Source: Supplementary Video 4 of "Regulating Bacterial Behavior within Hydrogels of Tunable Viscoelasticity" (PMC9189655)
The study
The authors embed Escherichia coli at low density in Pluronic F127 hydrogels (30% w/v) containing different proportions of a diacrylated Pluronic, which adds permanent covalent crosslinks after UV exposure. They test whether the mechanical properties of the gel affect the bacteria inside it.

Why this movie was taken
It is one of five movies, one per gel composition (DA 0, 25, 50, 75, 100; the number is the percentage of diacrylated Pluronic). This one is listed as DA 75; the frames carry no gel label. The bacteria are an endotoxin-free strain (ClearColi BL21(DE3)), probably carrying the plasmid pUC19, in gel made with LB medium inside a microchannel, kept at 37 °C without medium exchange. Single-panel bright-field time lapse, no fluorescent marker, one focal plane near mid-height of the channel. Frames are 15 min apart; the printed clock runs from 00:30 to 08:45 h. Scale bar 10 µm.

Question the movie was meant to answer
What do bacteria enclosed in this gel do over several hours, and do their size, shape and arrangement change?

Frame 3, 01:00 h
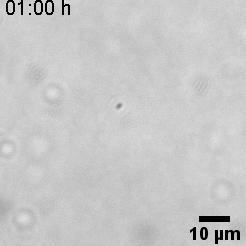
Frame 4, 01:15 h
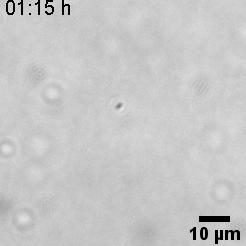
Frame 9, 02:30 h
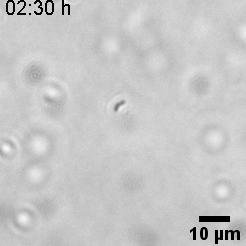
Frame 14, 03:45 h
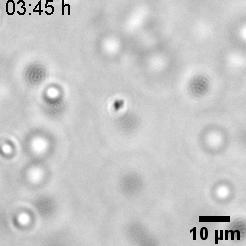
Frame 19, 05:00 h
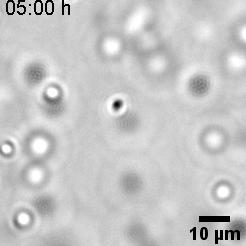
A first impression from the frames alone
A growing rod or file bends, kinks and shortens end to end into a compact clump within about an hour. The frames show a straight body curve (frame 8), bend near its middle (frame 9), kink sharply (frame 10), shorten end to end while broadening (frames 10-12), and merge its lobes into a dark oval (by frame 17). A single stiff-walled rod would not normally kink this sharply, so the likely reading is end-to-end daughters buckling at their newest septum under resistance at both tips. The collapse happens at only about 5 µm, probably at the two-to-four-cell stage, which suggests a critical length set by gel stiffness. Adhesion between daughters, ordinary sliding after division, or one arm tilting out of plane could look similar. No septum or cell boundary is resolved.

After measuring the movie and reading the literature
Gel-trapped bacterial chain buckles into a clump
A growing row of bacteria trapped in a stiff gel bends sharply near its middle, appears to draw its ends slightly closer together and packs into a compact clump, which is the buckling that the authors themselves report and mark with an arrow for this colony.

Bacteria sealed in a gel that hardly yields must put their new length somewhere. Here one lineage, in the DA 75 gel, grows as a straight rod or file, bends near its middle and folds. What caused it was not tested: no label shows cell boundaries, and nothing measures gel stress or depth.

The description holds. End-to-end distance rises to 4.54 µm at frame 9 and falls to 4.02 µm by frame 11 while the bend sharpens from 15° to 60° (frames 8-10) and area keeps increasing. The loss is 11-14% at four thresholds, against noise of 0.03 µm, with drift at most 0.25 px. The compact oval takes up to two hours from the bend, longer than the title says.

The best reading is buckling of an end-to-end chain of daughters resisted by the gel. All six lineages measured in five movies bend in some way. DA100 arcs and darkens at its bend, and one DA50 chain turns into a zigzag within 15 minutes, as joints between short rods would. The one DA25 and one DA0 chain become far longer with shallow bends.

Several results narrow this. Shortening of at least 10% is found in two of six lineages (DA75, DA100); the two DA50 lineages lose about 5%, and one grows back. One arm here fades slightly before the kink completes and edges soften, so tilt is likely part of the picture and could explain the shortening, though not the two arms at 60°. The paper's own Figure S8a shows a DA 75 colony that stays elongated to 6 h. DA100 bent at no shorter a length than DA75, so a critical length set by stiffness is not established here. Sliding by adhesion, known on surfaces, was not tested directly.

The event is already reported. The text describes chains that buckle where two adjacent cells leave the line, with earlier buckling at higher crosslinking; Figure 2d plots it for nine colonies per gel; Figure S5 shows this same colony before and after, at 02:30 and 02:45 h; Figures S6 and 3 show widening and rounding. Outside this paper the nearest result opened is buckling of adhering E. coli daughters on a surface (PMC5856753).

What I did not find in print is the small drawing-in of the tips, in two lineages. It cannot be told from tilt in a single focal plane. The finding is real but already reported, and scored low.

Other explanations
1. One arm tilts out of plane. As sole cause about 0.1; as contributor likely. For: edge sharpness drops, upper right arm fades to f10, contrast and halo rise later; the paper links contrast change to growth in z. Against: two arms visible at an in-plane angle of 57-60° while area rises. Not testable without a z-stack; it may account for some or all of the 12% shortening.
2. Ordinary sliding or snapping of daughters after division, from adhesion. About 0.1. For: about 95% of daughter pairs slide side by side on agar (PMC2818839); polar adhesion favours buckling on surfaces (PMC5856753). Against: the DA0 and DA25 chains shown (one each) stay end-to-end far longer, and the paper's buckling times differ between gels. Not tested directly.
3. A single filamentous cell bends. About 0.05. Against: sharp bend and later multi-lobed clump. Not excluded without a label.
4. Drift, threshold or noise. Below 0.03: drift at most 0.25 px; loss persists at 4 of 4 thresholds and is far above 0.03 µm noise. Focus is covered under rival 1.

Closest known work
- PMC9189655 (opened; source): the same colony, event and name for it. Left over: kink angle and a 12% in-plane shortening.
- PMC5856753 (passages opened): E. coli daughters on a surface buckle and reposition after division because of polar adhesion; surface growth, not enclosed gel. Nearest outside paper.
- PMC2818839 (passages opened): daughters slide side by side on agar in about 95% of first divisions; depends on substratum; no enclosing gel.
- PMC4208374 (passages opened): compressed E. coli colonies under agarose invade the third dimension, with a chain-buckling model; many-cell colonies at an interface.
- PMC12152833 (only a term search, no match): encapsulated probiotics; not read, so no comparison is claimed.

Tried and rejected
- Peak-scaled segmentation rejected for shortening: contrast doubles and shrinks the mask.
- Skeleton angles after about f13 unreliable once the object is a blob.
- DA0 after about f14, DA25 at threshold 45 (f14-f15) and DA50 centre at thresholds 45 and 60 after f12 break into pieces; DA100 later merges with a neighbour at low thresholds. Those values were not used.
- My first report counted DA50 as showing shortening; frame-by-frame measurement at several thresholds gives only about 5%, so that was withdrawn.
- Critical length against stiffness not fitted: one or two lineages per gel.
- Drift tested and rejected.

